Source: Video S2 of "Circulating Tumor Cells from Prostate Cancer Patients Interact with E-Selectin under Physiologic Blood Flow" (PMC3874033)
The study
The authors use flow devices to study how human prostate cancer cell lines, and circulating tumour cells from patients' blood, behave at surfaces carrying E-selectin, an adhesion protein of blood vessel walls. To see the tumour cells they label them with J591-488, a green-fluorescent antibody against prostate specific membrane antigen (PSMA), which is internalised after binding to the cell surface.

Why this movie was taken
It is part of the test of whether the antibody label alters cell behaviour under flow; a companion movie shows unlabelled cells. About one million labelled MDA PCa 2b cells (human prostate cancer line) were perfused through a 300 µm microtube coated with recombinant human E-selectin, at a shear stress of 1 dyn/cm2. Single greyscale panel, epifluorescence with 488 nm excitation; bright signal is the J591-488 label. Ten positions along the tube were filmed; this is a representative video. The printed clock runs from 0 to 2.7 s over 55 frames, about 0.05 s apart. Scale bar 20 µm.

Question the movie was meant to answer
How do antibody-labelled cells behave at the E-selectin-coated surface under flow?

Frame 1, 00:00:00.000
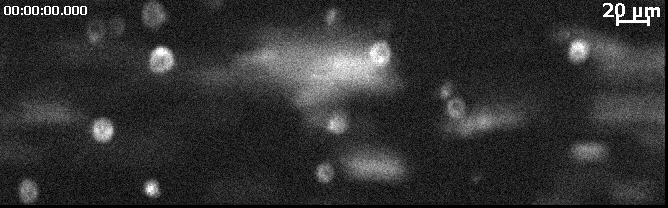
Labelled MDA PCa 2b cells are being carried past a wall coated only with recombinant E-selectin, a stripped-down version of inflamed endothelium. In vessels, E-selectin binds sialylated, fucosylated glycans such as sialyl Lewis x on passing cells. These bonds form and break quickly, so shear turns a captured cell over as bonds release at its rear and new ones form at its front: rolling. The test is whether cells carrying J591 on PSMA, which is not the expected selectin ligand, still do this.

Two populations already seem present. Roughly a dozen cells, the larger ones about 12–15 µm across, are crisp and round, so they lie near the focused wall and barely move during an exposure; they are probably tethered. Others are smeared along the tube axis, as expected for unbound cells. At 1 dyn/cm² in a water-like medium, a free cell near the wall should travel at several hundred µm/s, tens of µm per frame. The largest diffuse patch is probably a clump or several overlapping cells deeper in the stream.

J591 marks some cells as a rim and others as patches, consistent with surface PSMA plus some internalised antibody, and its brightness varies between cells. One frame cannot separate rolling from firm arrest.

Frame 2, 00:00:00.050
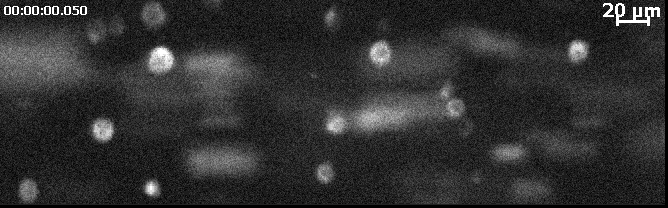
The adhesive split is now clear: bound cells hold against the wall while free cells are swept past them. The sharp, round cells keep their places to within about 1 µm over 50 ms, whereas the blurred ones have moved on or left. Flow appears to run from the scale-bar end toward the clock end. One short streak keeps its lane, length and brightness and advances about 50 µm, or roughly 1 mm/s; a longer one probably covers about 90 µm. If viscosity is near water's, these speeds place them some 10–20 µm off the wall, beyond the reach of selectin bonds. The large diffuse patch has left the middle of the field; the blur now at the downstream edge may be it, carried faster and deeper in the stream.

E-selectin bonds probably hold the slow cells, though nonspecific sticking would look similar. Rolling at a few µm/s would shift a cell by only a fraction of a micron here, so rolling and arrest remain unresolved.

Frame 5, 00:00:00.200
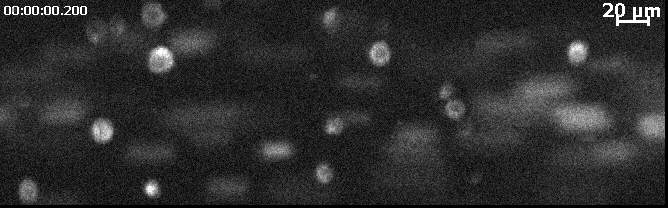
The captured cells keep their hold on the E-selectin surface for a further 150 ms of shear, while free cells stream past and none visibly joins them. Most tethered cells, including the bright ones, stay within about 0.5 µm. Two in the middle of the field may have crept about 1 µm downstream; rolling at 5–10 µm/s would do that, but the shift is near measurement error. J591 patches within cells flicker too much to show rotation.

One free cell can be followed throughout: its steps shorten from about 52 to 47 to 42 µm per frame (roughly 1.0 to 0.85 mm/s) as it passes between two tethered cells. A neighbouring free cell holds about 62 µm per frame, so frame timing is not the cause. Disturbed flow around the bound cells, or drift toward the wall, probably slows it; gravity alone seems too slow. It remains far faster than a selectin-bound cell.

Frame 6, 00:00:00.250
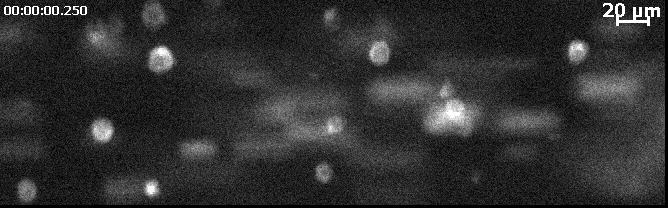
The captured cells keep resisting shear even where free cells pass beside or over them. The bright mass around one of the paired mid-field cells is probably not a capture. A bright free cell upstream would land there after a step of about 80 µm (1.6 mm/s), matching its neighbours' roughly 76 and 88 µm, so the two cells most likely just overlap in projection. Another free cell, still making about 62 µm per frame, has passed the small bright cell at the tube's edge without dislodging it. The tethered cells stay within about 1 µm, so the creep suspected earlier gets no support, though slow rolling remains possible.

The cell that had been slowing now advances about 49 µm, up from 42. That recovery argues against steady drift toward the wall and favours a brief disturbance by the bound cells, or measurement error. E-selectin bonds, if they hold the tethered cells, are acting only on those already in contact; no new capture is evident.

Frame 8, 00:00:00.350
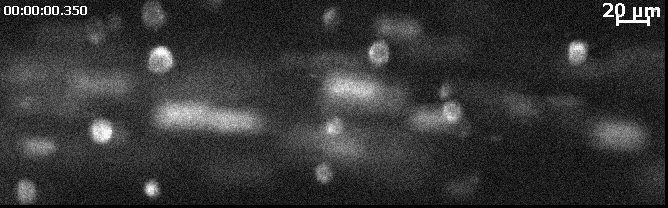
The adhesive interactions still hold the wall-bound cells, while the free cells stay at stream speed. The bright mass has cleared the paired mid-field cell, leaving it round and in place, which supports overlap rather than capture. The free cell responsible moves about 83 µm per frame. A faster cell behind it, at about 90 µm per frame, closes the gap, so the bright elongated patch downstream is probably their two streaks merging, with no evidence that they stick together. Another fast cell crosses the smaller paired cell without removing it.

The cell that had slowed now advances about 50 µm per frame while passing just beside a tethered cell. That weakens the idea that bound cells disturbed it and makes measurement error more likely.

The larger paired cell may have shifted about 1 µm downstream, but a free cell overlaps its edge; the others barely move. Slow rolling and arrest remain unresolved, and no new capture is evident.

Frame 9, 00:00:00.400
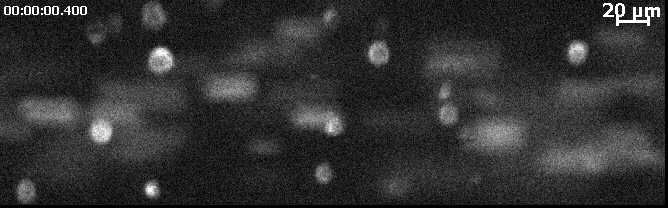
One captured cell may be moving along the E-selectin wall while its neighbours hold. The larger paired mid-field cell, now clear of the passing free cell, lies about 2 µm further downstream and slightly sideways; its smaller partner stays put, so this is not image drift. If real, the step averages about 40–50 µm/s, still far below stream speed. Bonds releasing at its rear and re-forming ahead could produce it, as could slack in a tether or a nudge from the free cell. That cell's overlap makes the earlier position uncertain, so rolling needs continued motion.

The free cell itself probably now trails past the next tethered cell downstream, a step of about 70 µm, so their bright overlap is not a capture. Other free cells still make roughly 50–77 µm per frame. The elongated patch has been replaced near the downstream edge by a shorter streak, consistent with two overlapping cells separating rather than sticking. The remaining bound cells stay within about 1 µm, and no new capture is evident.

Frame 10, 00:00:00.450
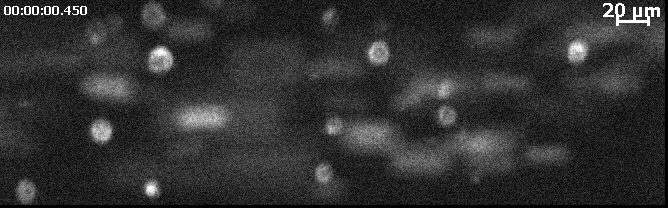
Selectin-type adhesion still holds only the cells already at the wall. The free cell that was trailing past a tethered cell has moved on about 72 µm and leaves that cell round and in place, confirming overlap rather than capture. Other free cells in focus advance roughly 68–76 µm (about 1.4–1.5 mm/s). The cell that once slowed has left the field downstream without being caught. A fainter cell elsewhere probably makes about 50 µm, so it seems to ride a slower layer nearer the wall.

The larger paired mid-field cell may have moved again, by about 1 µm downstream and 1 µm sideways, while other bound cells stay within about 0.5 µm. Two small steps in the same sense favour real motion of this cell, such as slow rolling or swinging on a loosened tether. The sideways component fits a pivot at least as well as rolling, and each step is close to measurement error. Its J591 rim is too noisy to show rotation. No new capture or release is evident.

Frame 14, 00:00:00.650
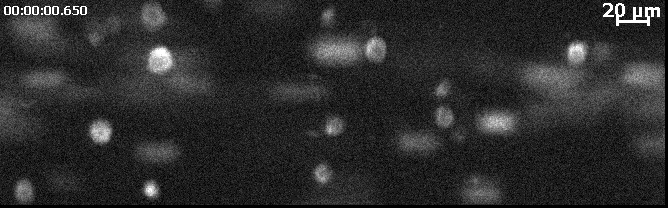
Some captured cells now appear to be rolling slowly along the E-selectin wall. Both paired mid-field cells shift gradually about 1.5 µm downstream over 200 ms (roughly 7 µm/s), with little sideways movement. A rimmed cell upstream of centre moves nearly 2 µm downstream but also about 2 µm sideways, which could be a pivot on a tether. The large bright cell toward the downstream end holds its place, so stage drift does not explain these differences. Selectin bonds letting go at the rear and re-forming ahead would give such slow, uneven travel, and variation in ligand density between cells could explain why some hold. The shifts are still small, and no rotation is resolved.

Free cells still make about 55–80 µm per frame. Two tethered cells brightened transiently as free cells overlapped them, and both remained bound. A faint, unsmeared round body has just appeared beside the tethered cell nearest the upstream end. It may be a newly slowed cell, but one frame cannot establish capture.

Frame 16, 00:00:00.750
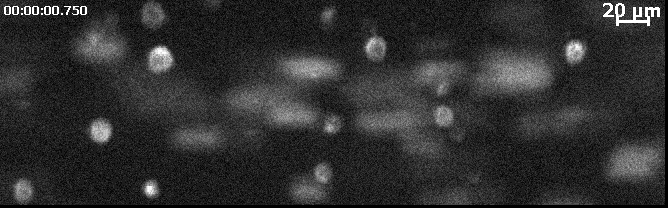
The wall-bound cells still resist shear, and the clearest slow mover is a patchily labelled cell near mid-field. It travels about 1.5 µm downstream in 100 ms (roughly 15 µm/s), in the same direction at each step, while free cells still make about 55–77 µm per frame. That speed would fit selectin bonds breaking behind the cell and forming ahead, although a streaming neighbour brushes past its image midway and its J591 patches do not clearly show turning.

The tethered cell nearest the upstream end also shifts about 1 µm and then stops. Such a hesitant step is expected of short-lived bonds, but it could equally be slack in a tether. Several others stay within 0.5 µm along the flow. Nearly all bound cells share a sideways shift of about 0.5 µm, so sideways movement is weak evidence for pivoting.

The faint round body suspected of being newly slowed was gone 50 ms later, so it was not a stable capture. No bound cell is released.

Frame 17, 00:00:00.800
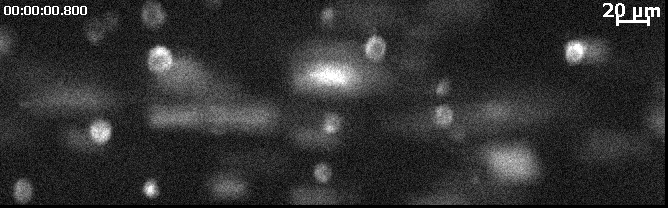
The captured cells hold against the wall through another 50 ms of shear, and the slow movement suspected earlier pauses or falls below what one frame step can resolve. The larger paired cell and its smaller partner shift less than about 0.5 µm, and the patchily labelled cell no more than about that. Rolling at 7–15 µm/s would add only 0.3–0.8 µm, so this neither supports nor excludes selectin bonds breaking and re-forming.

Free cells remain unbound: one large diffuse cell or clump advances about 77 µm (1.5 mm/s). The very bright elongated patch is probably a deeper, faster cell (about 110 µm per frame) overtaking one moving about 65 µm, since both would arrive there together. The tail on the upstream side of the bright upstream cell is probably a newly entering free cell, not a membrane tether.

Two faint round bodies near the downstream end, partly masked before by a passing cell, may be dim cells at the wall. No capture or release is established.

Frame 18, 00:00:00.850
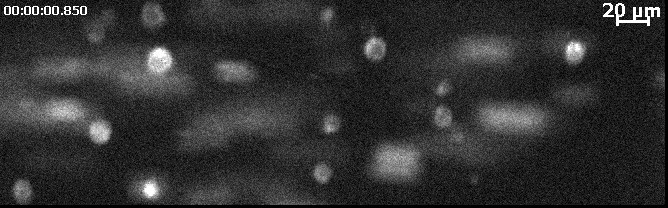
The captured cells again withstand the shear, and the free cells resolve two earlier questions. The tail beside the bright upstream cell has separated and probably reappears about 70 µm downstream, leaving that cell round and in place, so it was a passing cell rather than a stretched membrane tether. The very bright patch has given way to a compact streak about 60 µm on and a fainter, broader one about 110 µm on, as expected if two unbound cells at different depths had overlapped. The small bright cell near the tube edge gains a halo where a free cell would land after about 49 µm, so this is probably overlap too, not capture.

The patchily labelled cell and the mid-field pair stay within about 0.5 µm; slow rolling remains untested over one step, and the patchy cell's bright J591 region shows no clear turning. The faint bodies near the downstream end persist, which makes dim, wall-held cells more likely. No capture or release is established.

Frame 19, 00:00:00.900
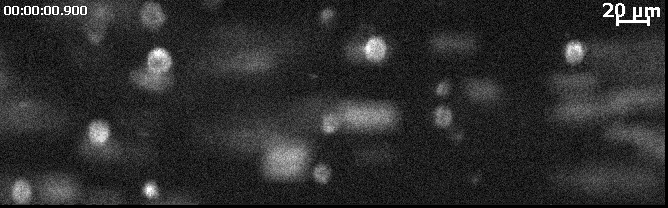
The captured cells keep their grip on the E-selectin wall while free cells sweep past. The halo around the small bright cell at the tube edge has moved on, probably to a diffuse body about 55 µm downstream, which leaves that cell round and in place and confirms overlap. A broad free cell makes about 67 µm (1.3 mm/s) and passes close to another tethered cell without dislodging it.

The patchily labelled cell moves no more than about 0.5 µm in this step, as a free cell making about 89 µm brushes its image. Taken since clock 0.650, however, its outline has gained about 2 µm (roughly 9 µm/s), so it still creeps, more slowly than first estimated. Its bright J591 patch has gained clearly less than the outline and may be starting to slip back from the downstream flank. A mark on the wall-facing side of a rolling cell would do this, because that side is held by bonds while the cell body moves on; a cell merely swinging on a taut tether need not turn.

The rimmed upstream cell gains a halo that fits a passing cell. No capture or release is established.

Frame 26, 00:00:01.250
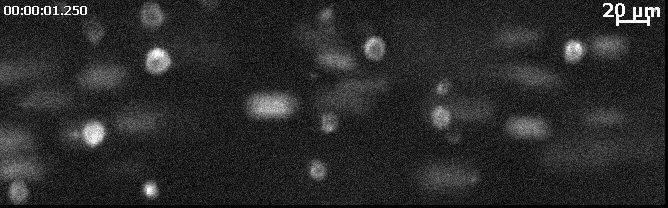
Slow rolling along the E-selectin wall now has its best support, because the captured cells diverge and the J591 pattern turns with them. One bright cell near the downstream end creeps about 3 µm along the flow in 350 ms (roughly 10 µm/s), mostly in small steps over the last 250 ms, and its label pattern changes as it goes. The patchily labelled cell adds about 1 µm, mostly early, and its bright patch, earlier on the downstream flank, now lies nearer its middle. The patch has lagged behind the cell, as a mark on the wall-facing side of a rolling cell would. A change of focus could alter a pattern too, but would not by itself shift a patch upstream.

A neighbour by the tube edge advances about 2 µm, and one faint body probably about 2 µm, which strengthens its reading as a dim wall-bound cell. The small bright edge cell and the bright upstream cell hold, so drift is excluded. Differences in ligand or bond number could explain the cells that hold.

Another mid-field cell stays put until the last 50 ms, then shifts about 2 µm downstream and 1.5–2 µm sideways, perhaps as one bond fails and another tether tightens. A bright free cell makes a steady 65–69 µm per frame (1.3–1.4 mm/s), crossing beside the pair without dislodging either cell.

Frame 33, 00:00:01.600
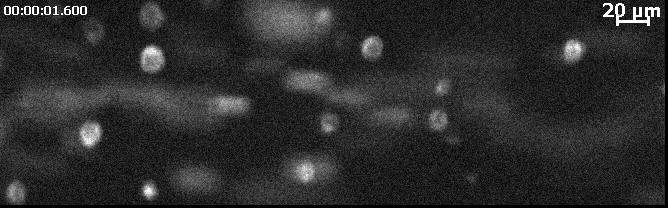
The wall-bound cells now show the stop-and-go motion expected of short-lived selectin bonds. One mid-field cell jumps about 6–7 µm downstream within the first 50 ms, then holds to within about 1.5 µm for 300 ms. That averages about 120–140 µm/s, well below stream speed, so its bonds probably failed briefly before new ones caught it. A brighter arc of J591 that faced downstream before the jump lies toward the tube edge after it, so the cell probably turned as it went. A free cell overlapping it at the jump may have nudged it.

The large bright cell near the downstream end, a slow mover until now, changes little until about 1.500, then moves about 3 µm in 100 ms as a free cell (62–70 µm per frame) brushes past. The neighbouring bright cell creeps another 2–3 µm (about 7 µm/s), and its J591 pattern keeps changing, ending with a bright crescent on its upstream side. The larger paired cell advances about 2 µm. The patchy cell and the smaller partner barely move, and the patchy cell's label keeps its place, so neither drift nor focus easily explains this.

Creep together with a turning label strengthens slow rolling over a tether pulled taut. No cell visibly detaches or is newly captured.

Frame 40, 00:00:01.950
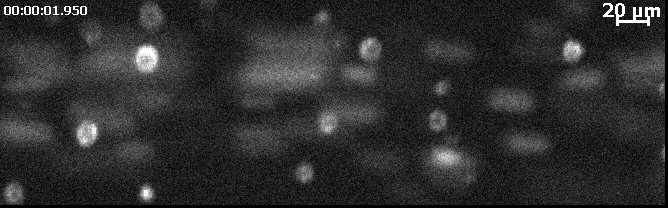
Slow rolling is now the better reading for the two bright cells near the downstream end. The larger one, which had moved only in a burst, creeps about 3 µm over 350 ms (roughly 8 µm/s), in small steps that keep the same direction; its neighbour adds about 2 µm. Selectin bonds that continually break behind a cell and re-form ahead would produce this, whereas a tether pulled taut should stop. The larger cell's bright J591 cap lies to its side, near the axis about which a rolling cell turns, so it says little about rotation. The small bright edge cell, long a holder, probably advances about 1.5 µm. The bright upstream cell and mid-field pair stay within about 0.5 µm, so drift is not responsible. A small wall-bound cell also begins to edge into the field from upstream.

A compact, bright free cell travels only about 34–37 µm per frame (0.7 mm/s). In water-like medium, that places it within a few micrometres of the wall, yet it shows no braking, so proximity alone does not ensure capture. Its halo in the latest frame is probably overlap with a deeper cell.

No capture or release is evident.

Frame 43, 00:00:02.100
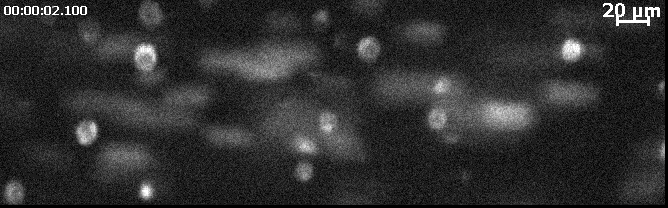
Wall adhesion persists, and one free cell now probably skims the E-selectin surface without being caught. The compact bright cell noted earlier advances only about 27–30 µm per frame (0.55–0.6 mm/s), down from 34–37, so the earlier statement that it showed no braking needs revising. In water-like medium this speed leaves a gap of perhaps only a micrometre or two beneath it. Drift into slower fluid explains the change at least as well as brief bonds. It also shifts sideways and comes close to a tethered cell, but does not stop. In contrast, a cell farther from the wall holds a steady 64–68 µm per frame.

The larger downstream cell and a round mid-field cell may creep about 1 µm, compatible with continued slow rolling but near measurement error. The pair holds, the smaller partner brightening only as a free cell overlaps it. A faint body beside the larger partner also stays put, possibly a dim wall-bound cell. No release or stable capture is evident.

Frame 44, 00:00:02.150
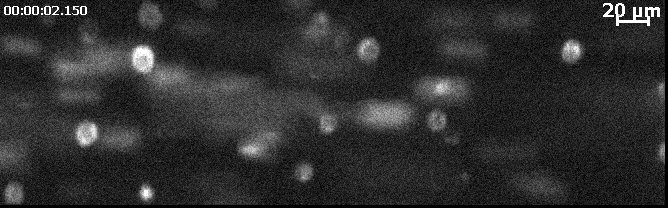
The captured cells keep their hold through another 50 ms of shear, and the compact free cell skimming the E-selectin wall still escapes. It probably advances about 33 µm (0.65 mm/s), slightly faster than its last 27–30 µm steps, although a passing cell overlaps it. That weakens progressive descent toward the wall as the reason for its slowing; a brief interaction or measurement error fits as well.

The brightest free cell near mid-field clears the larger paired cell, advancing about 75 µm (1.5 mm/s) and leaving that cell in place. Another, at a similar speed, now overlaps the smaller partner, so this is again probably not a capture.

Nearly all bound cells share a sideways shift of about 1 µm, pointing to image or tube movement. The large bright downstream cell also moves about 1–1.5 µm along the flow while most others stay level. This agrees with its earlier creep and slow rolling, but one step is close to measurement error. No release is evident.

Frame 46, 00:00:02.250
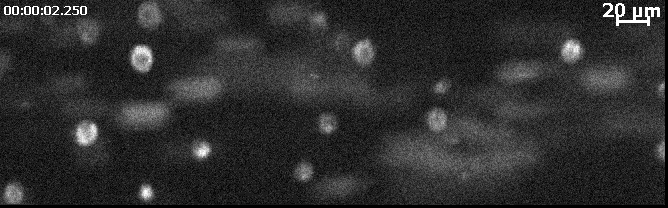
One free cell now brakes sharply against the E-selectin wall, giving the clearest evidence so far of a capture beginning. The compact bright cell that had been skimming the surface advances about 24 µm, then only about 6 µm in the next 50 ms (roughly 0.5 to 0.12 mm/s), and its smear contracts to a round body. A cell of its size sliding just above the wall should still travel at a few hundred µm/s in water-like medium, so proximity alone probably cannot explain the slowing. First selectin bonds pulling on its membrane would. Stable capture requires it to stay or roll slowly.

Nearby free cells keep 76–79 µm per frame, so flow has not dropped. One has cleared the smaller paired cell, leaving it in place and confirming overlap.

The rimmed cell upstream of centre barely moves, then shifts about 2.5 µm downstream and roughly 1.5 µm sideways in the last 50 ms. A small cell near the tube edge beside it gains about 1.5 µm over the 100 ms. The pair and the large downstream cell move little, so these are local slips, perhaps one bond failing before another tightens.

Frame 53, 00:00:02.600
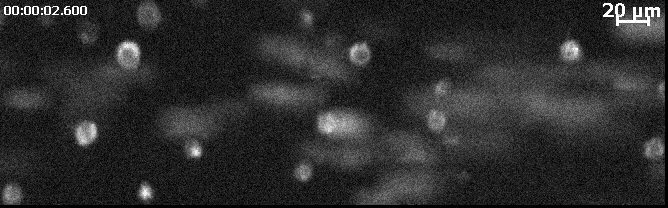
Rolling on E-selectin now shows most clearly in the large bright cell near the downstream end. It moves about 8 µm in 350 ms (roughly 24 µm/s), first in even steps of about 1 µm, then about 4 µm within 100 ms, then almost nothing. Travel of more than half a cell diameter is hard to explain by a tether pulling taut; fast selectin bonds breaking behind and forming ahead fit better. The downstream holder closest to it and the mid-field pair stay put, so this is not drift.

The compact bright cell that braked is still at the wall. It creeps about 4–5 µm, mostly in the first 100 ms, and never returns to the stream, which supports capture into slow rolling. A small cell near the tube edge moves about 3, 3 and 1 µm in successive steps and then stops, some 7 µm on, as if bonds were accumulating. A round, rimmed cell does the same at the upstream edge: it slides fully into the field over about 8 µm in 250 ms, then holds.

Free cells still make about 75 µm per frame. One now overlaps a mid-field tethered cell, which holds. J591 labelling therefore coexists with repeated slip-and-hold travel along the wall.

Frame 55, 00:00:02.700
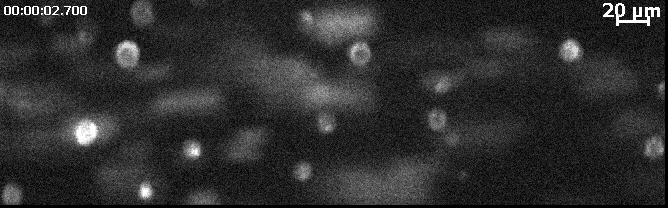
Selectin-type adhesion ends the movie as it has acted throughout, with some cells held and others creeping at very different rates. A dim, round cell at the tube edge toward the downstream end, nearly still for most of the movie, moves about 2 µm in each 50 ms step (roughly 40 µm/s). A compact bright cell, the captured skimmer, creeps about 1 µm. Most others, including the mid-field pair, stay within about 0.5 µm, so drift is not responsible. Bonds breaking behind and forming ahead would give this spread if ligand or bond number differs between cells.

The mid-field tethered cell emerges round and in place from its overlap. The free cell responsible makes about 80 µm per step and probably now brightens a bound cell farther downstream, so that is not a capture.

J591-labelled cells can thus tether and probably roll slowly, with label patterns in several cells that turned as they moved. Ruling out a label effect or nonspecific sticking needs comparison with unlabelled cells and a selectin-free control.

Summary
Human prostate cancer cells adhere here to a tube wall coated only with E-selectin. In other systems its fast bonds with glycans on the cell surface break at a cell's rear and re-form at its front, so shear rolls the cell. From 0 s roughly a dozen J591-labelled cells sit at the wall while unbound cells mostly pass at about 0.7–2 mm/s. Single steps made many bound cells look fixed, but from 0 to 2.7 s the bound cells end downstream, by about 2–21 µm (roughly 1–8 µm/s, median about 4). The large bright downstream cell goes furthest, mostly after 1.5 s. A mid-field cell jumps about 6–7 µm early in 1.25–1.6 s, then holds; a small cell near the tube edge does much the same, over about 7 µm, after 2.25 s. The J591 pattern of several cells turns as they move. One free cell slows from 0.7 mm/s near 1.95 s, brakes sharply by 2.25 s and is still at the wall, creeping, at 2.7 s. Another round cell slides about 8 µm into the field at the upstream edge by 2.5 s, then holds. No bound cell visibly returns to the stream.

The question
The movie answers this partly. Labelled cells clearly stay at the E-selectin surface at 1 dyn/cm², and most move slowly and unevenly downstream, far below half the free-stream speed, a limit used elsewhere to define rolling prostate cancer cells (PMC4322988). The label supports true turning. In the patchily labelled mid-field cell the outline advances about 6 µm while its bright patch advances only about 2 µm, passing from the downstream flank to the middle. The bright neighbour of the large downstream cell changes pattern while it creeps (0.75–1.7 s) and keeps it once it stops. This is how the wall-facing side of a rolling cell should behave, though focus could contribute and the furthest traveller shows little change, so some slip is possible. Neighbours travel different distances, so image drift cannot explain it. Without a selectin-free surface, nonspecific sticking is not excluded. In the companion movie, unlabelled bound cells creep unevenly too, at about 0.2–13 µm/s (median about 8), so the behaviour is alike in kind; whether J591 slows it needs all ten positions.

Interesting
1. Bound cells differ up to tenfold in travel. Ligand number, cell size or uneven coating could cause this. The spread is fairly certain, its cause unknown. Staining selectin ligands (for example with HECA-452) on tracked cells, and repeating on varied coating densities, would test it.

2. J591 brightness does not obviously predict speed: the large bright downstream cell travels furthest, and the small bright edge cell among the least. PSMA-bound antibody may therefore not control adhesion. Confidence is low with so few cells and with focus affecting brightness. Tracking many cells across antibody doses, with an isotype control, would test it.

3. The captured cell slowed over hundreds of milliseconds before braking. It may have drifted into slower fluid and then formed its first bonds, perhaps through surface protrusions. Braking is fairly certain; bonding is probable. Faster side-view imaging with E-selectin-blocking antibody or calcium removal would separate fluid effects from bonds.

